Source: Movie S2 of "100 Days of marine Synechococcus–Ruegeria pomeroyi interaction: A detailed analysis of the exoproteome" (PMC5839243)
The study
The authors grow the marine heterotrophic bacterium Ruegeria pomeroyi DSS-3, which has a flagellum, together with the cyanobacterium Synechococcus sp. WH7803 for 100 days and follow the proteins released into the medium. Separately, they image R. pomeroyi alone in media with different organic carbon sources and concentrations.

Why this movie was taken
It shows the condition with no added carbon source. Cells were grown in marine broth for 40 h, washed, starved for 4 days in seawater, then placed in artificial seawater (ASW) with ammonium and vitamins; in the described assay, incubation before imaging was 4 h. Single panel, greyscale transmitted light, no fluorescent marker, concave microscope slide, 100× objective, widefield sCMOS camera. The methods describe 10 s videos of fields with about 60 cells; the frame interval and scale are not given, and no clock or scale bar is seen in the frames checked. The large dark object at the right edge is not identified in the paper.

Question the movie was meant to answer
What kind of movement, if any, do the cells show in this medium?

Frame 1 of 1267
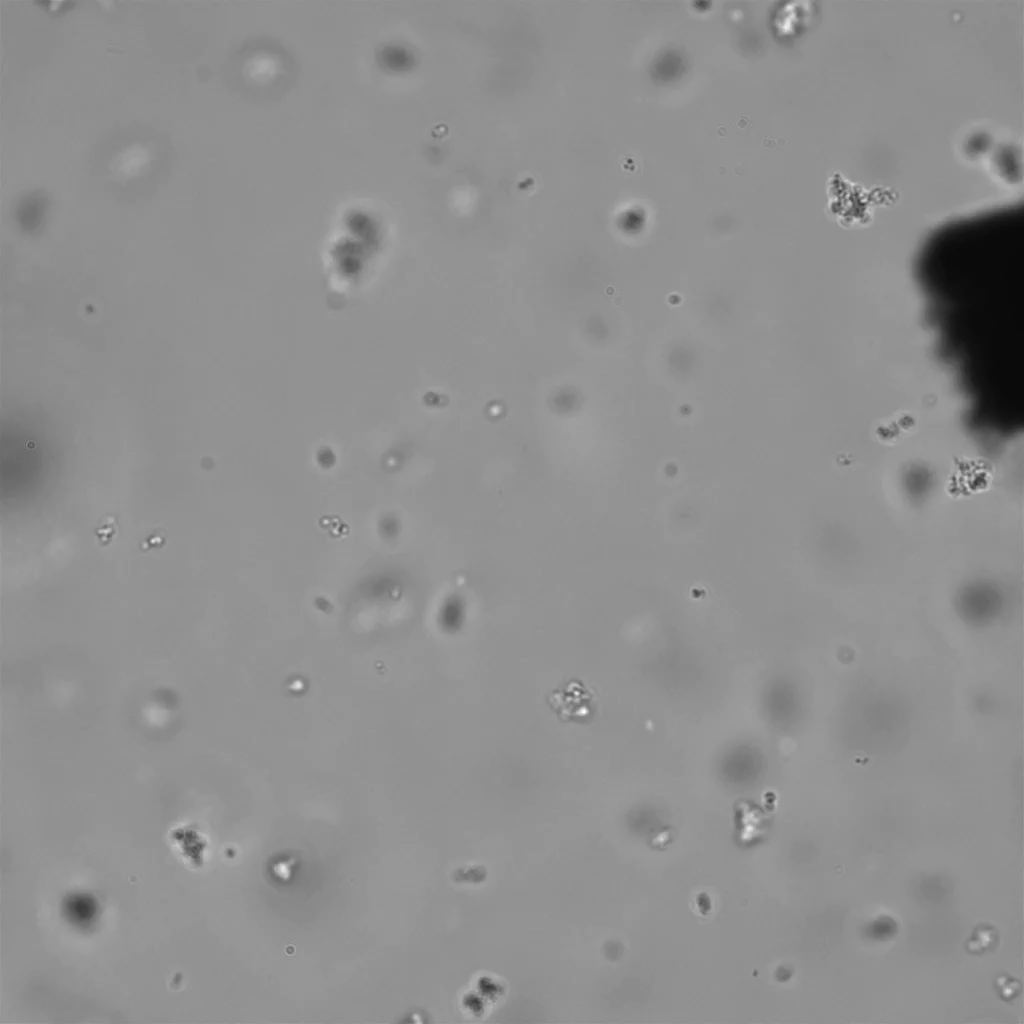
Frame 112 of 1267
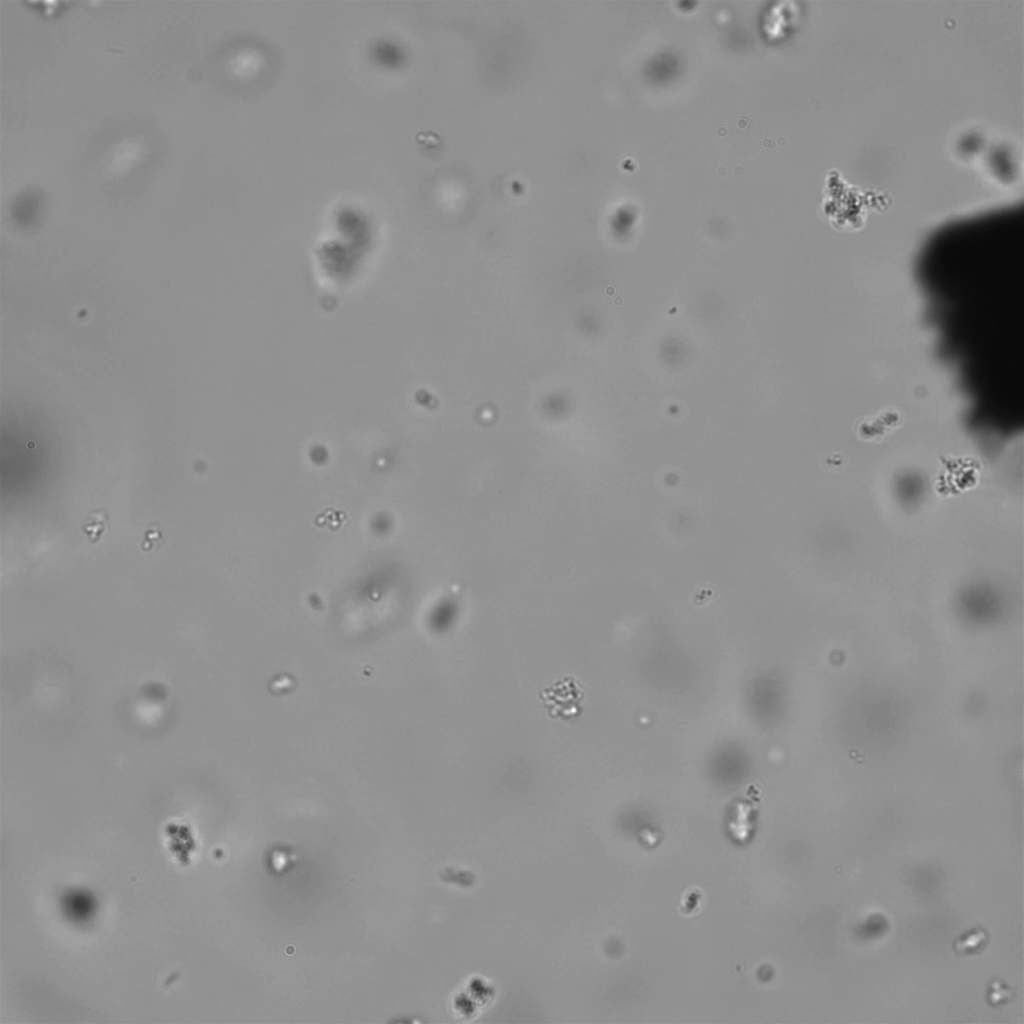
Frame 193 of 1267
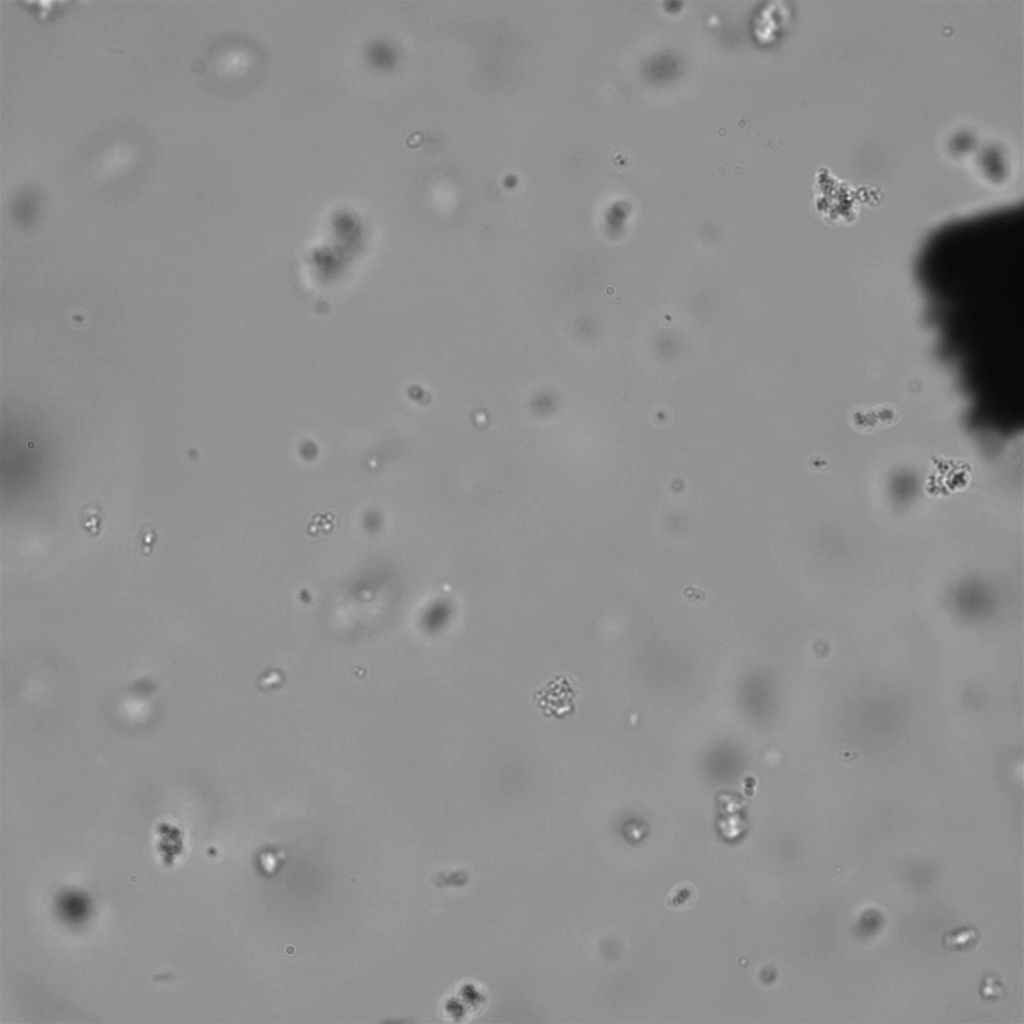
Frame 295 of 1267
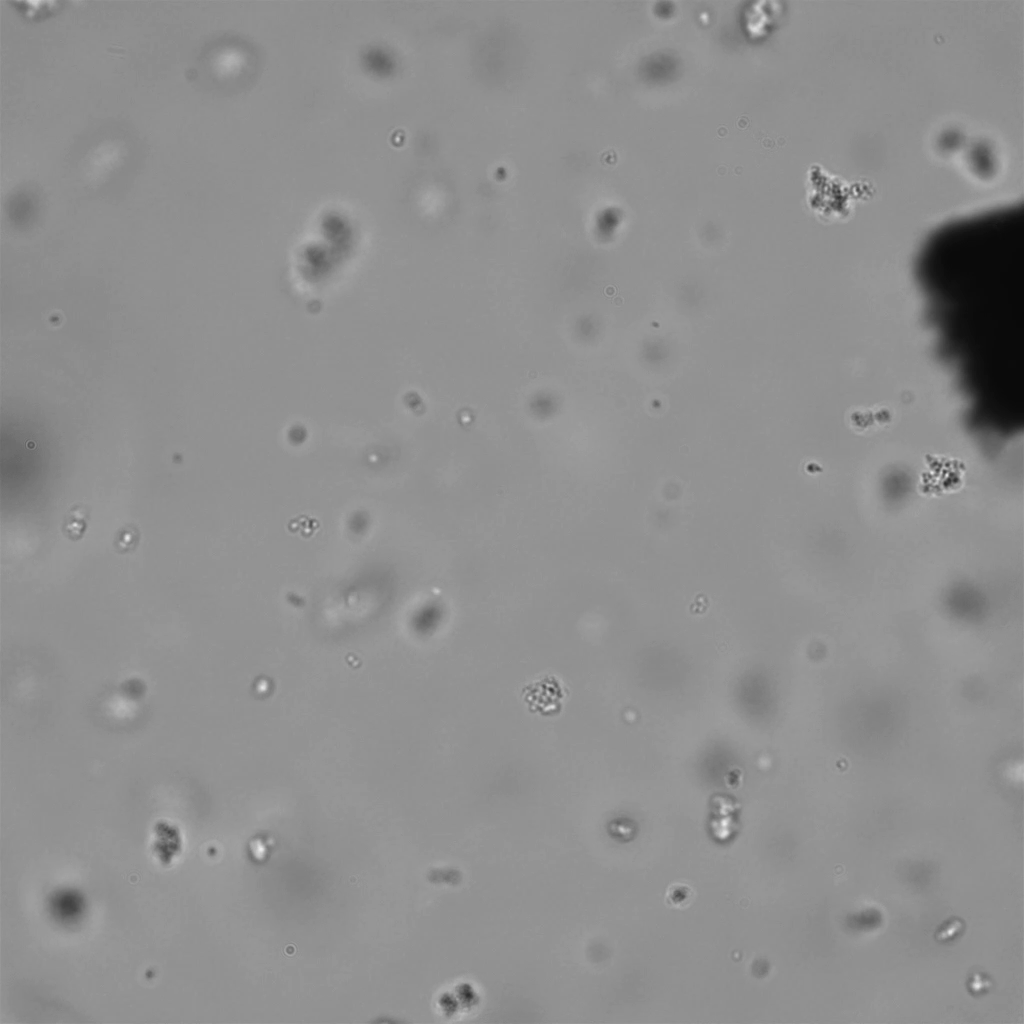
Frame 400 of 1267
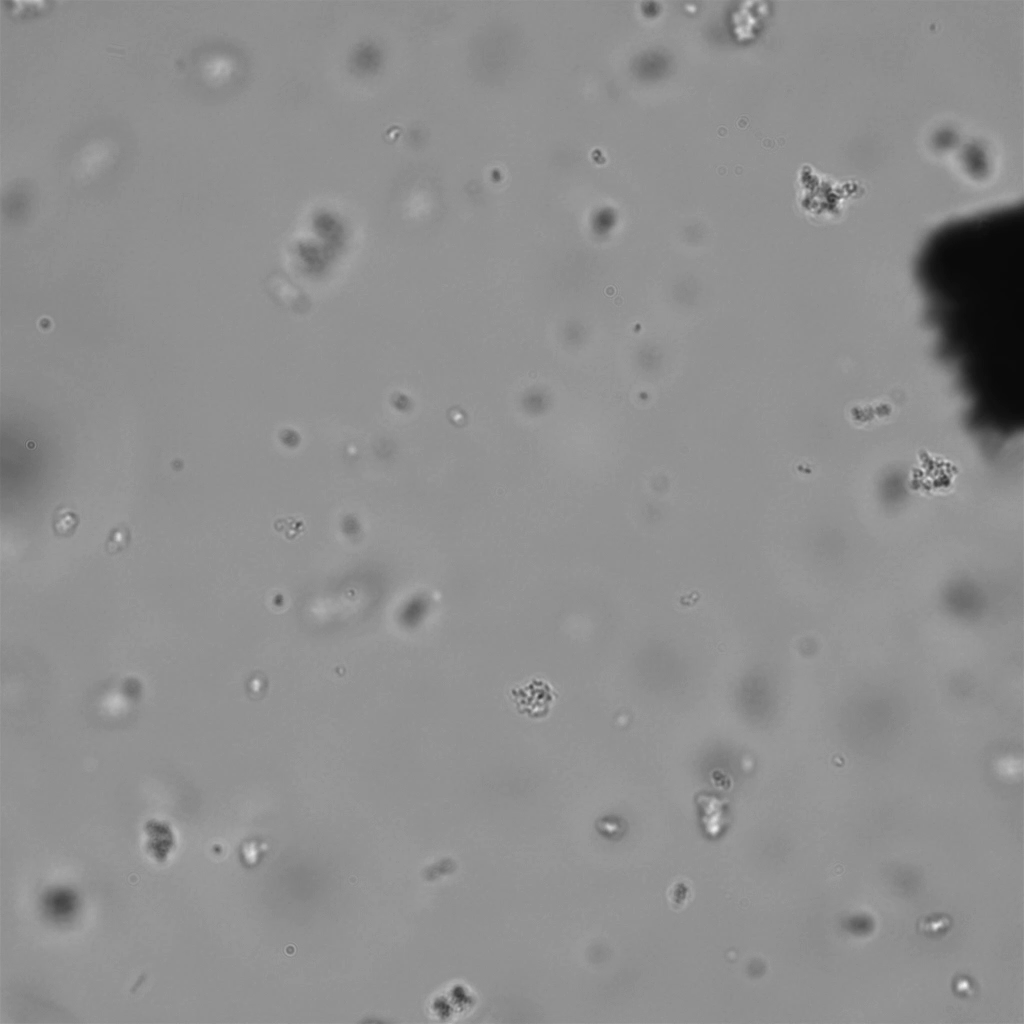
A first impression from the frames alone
Drift speed tracks the sign of defocus: pale-blurred bodies outrun dark-blurred ones, suggesting a shear gradient with depth. Seen by comparing first and last positions on the sheets (rough reading): pale out-of-focus bodies move about one and a half to two times as far as dark out-of-focus bodies, with sharply focused ones mostly between. This holds for clumps and small bodies, and in several parts of the field. In transmitted light, bodies on opposite sides of focus often have opposite contrast, so the pattern probably reports depth. The nearly stationary broad dark shadows would then lie further to the dark side, plausibly at the glass. The notes invoke 'uneven flow' case by case; one ordered shear profile could explain most of the lags, overtakings and apparent partings without cell behaviour. It would also give a depth-specific baseline that must be subtracted before small self-propulsion is judged.

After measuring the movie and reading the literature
Depth-layered water flow carries the starved bacteria
In the "no carbon" movie the tracked bacteria and clumps are all carried the same way, and all 11 pale blurred bodies measured travelled faster than all 20 dark blurred ones, most simply because they sit at different depths in a slow flow whose speed changes with depth.

No z-stack exists for these cells, so depth is inferred throughout; what is measured is a link between blur contrast and drift speed.

The source legend says starved Ruegeria without added carbon show only Brownian motion. The movie also shows a steady bulk drift to the left. I seeded bodies from still frames as dark-blurred, pale-blurred or sharp, tracked them and inspected the crops. All 11 pale bodies moved faster than all 20 dark ones (medians 0.111 and 0.061 px per frame, p=6e-6), and 26 sharp ones lay between in median (0.084) while overlapping both. The split survives with no tracks excluded and with a strict set. Field position explains almost nothing, a size proxy drops out beside class, and velocity across the flow is the same.

Some results go against a smooth depth scale. Speed falls with blur among dark bodies (rho -0.46, p=0.04) but does not rise with blur among pale ones, and the contrast of sharp bodies does not matter. In S3 dark bodies are again slower than pale (16 and 10 bodies, p=4e-5), but two dark bodies overlap and pale equals sharp. In S1 nothing is resolved, and sharp bodies are not intermediate.

The best explanation, about 85% likely, is passive shear: water at one depth moves faster than at another. The optical step is known, since the bright-field centre lobe of a phase object changes sign through focus (PMC3928359). Untested here are which side is nearer the glass, the profile and the driver.

No propulsion is needed. Small sharp bodies diffuse (exponents 0.93 and 0.98). The 27 blurred bodies look directed if one drift is subtracted (1.33) but near-diffusive with leave-one-out class drift (1.07); none of 300 label shuffles did as well. The legend is right that there is no sign of swimming among the bodies I tracked; a single-drift correction would mislead automated tracking. Systematic sinking is not seen, and the black object is probably in the optics.

Figure 5 and the passages I read give motile-cell counts only. Mapping microflow from defocus in bright field is established; the nearest paper is PMC9246883. What remains is a tidy but ordinary fluid effect in one published movie, useful as a baseline for judging small motions and of little biological interest.

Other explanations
1. Body size or type sets both contrast and speed. About 5%. Size alone correlates with speed (rho -0.37), but class survives with size included (t=6.5 vs -0.8) and size has no significant effect within any class (p=0.10, 0.78, 0.26). The proxy mixes size with contrast and blur.
2. Another property that sets both contrast and drift at one depth (e.g. density or refractive type). About 5%. Passive bodies at one depth should share the flow speed, but depth was not measured.
3. Lateral variation of flow across the field. About 1%: position-only R2 0.003.
4. Stage or camera drift. Under 1% as the cause of the difference, since it shifts all bodies equally; it could add a common offset.
5. Self-propulsion. About 1%: common direction and diffusive residual motion.
6. Sinking or focus drift producing the pattern. About 1%: edge width has no consistent trend (dark 10 of 18 widen, p=0.64; pale 4 of 7, p=0.94).
Convection, evaporation or settling of the drop in the concave slide would be drivers of the shear, not rivals, and cannot be told apart here.

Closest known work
PMC9246883 (opened) is the nearest: bright-field defocus particle tracking maps 3D microflow and recovers a Poiseuille profile. Same principle; it uses calibrated beads, a reference library and spherical aberration to remove the above/below ambiguity, whereas here only the sign of contrast is used and depth is uncalibrated.
PMC3928359 (opened): bright-field phase point-spread function whose central lobe changes sign with defocus; also images unstained bacteria. It supplies the optical link and has no flow.
PMC4659942 (opened): 3D tracking of bacteria from defocused phase-contrast patterns; used for swimming, not shear.
PMC4557086 (search result only, a check, not opened): ring detection for 3D tracking.
Left as new: only that this particular published motility movie contains depth-ordered drift, and the size of the false directed motion it leaves.

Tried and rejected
Automatic blob sign from LoG extrema was rejected as a depth label: bright halos of dark bodies count as bright and clumps split into many points; in that raw output sign did not order the speeds. A check (background contaminated by slow bodies) and a check (no output) gave nothing usable. The large black object as a focus reference: rejected. It sits within 1 px in S2 and S3 (correlation 0.9996), shifted by about 25 px in S1, with the same dust in all, so it is probably in the optics (inference). Static dark shadows as markers of the glass: not established; one static pale patch recurs in S3 and is probably optical, the dark shadows of S2 do not clearly recur. Systematic settling: no trend. Size as the cause: not supported. My first drift-subtraction test used class means from the same tracks; it was replaced by the leave-one-out and shuffled version.

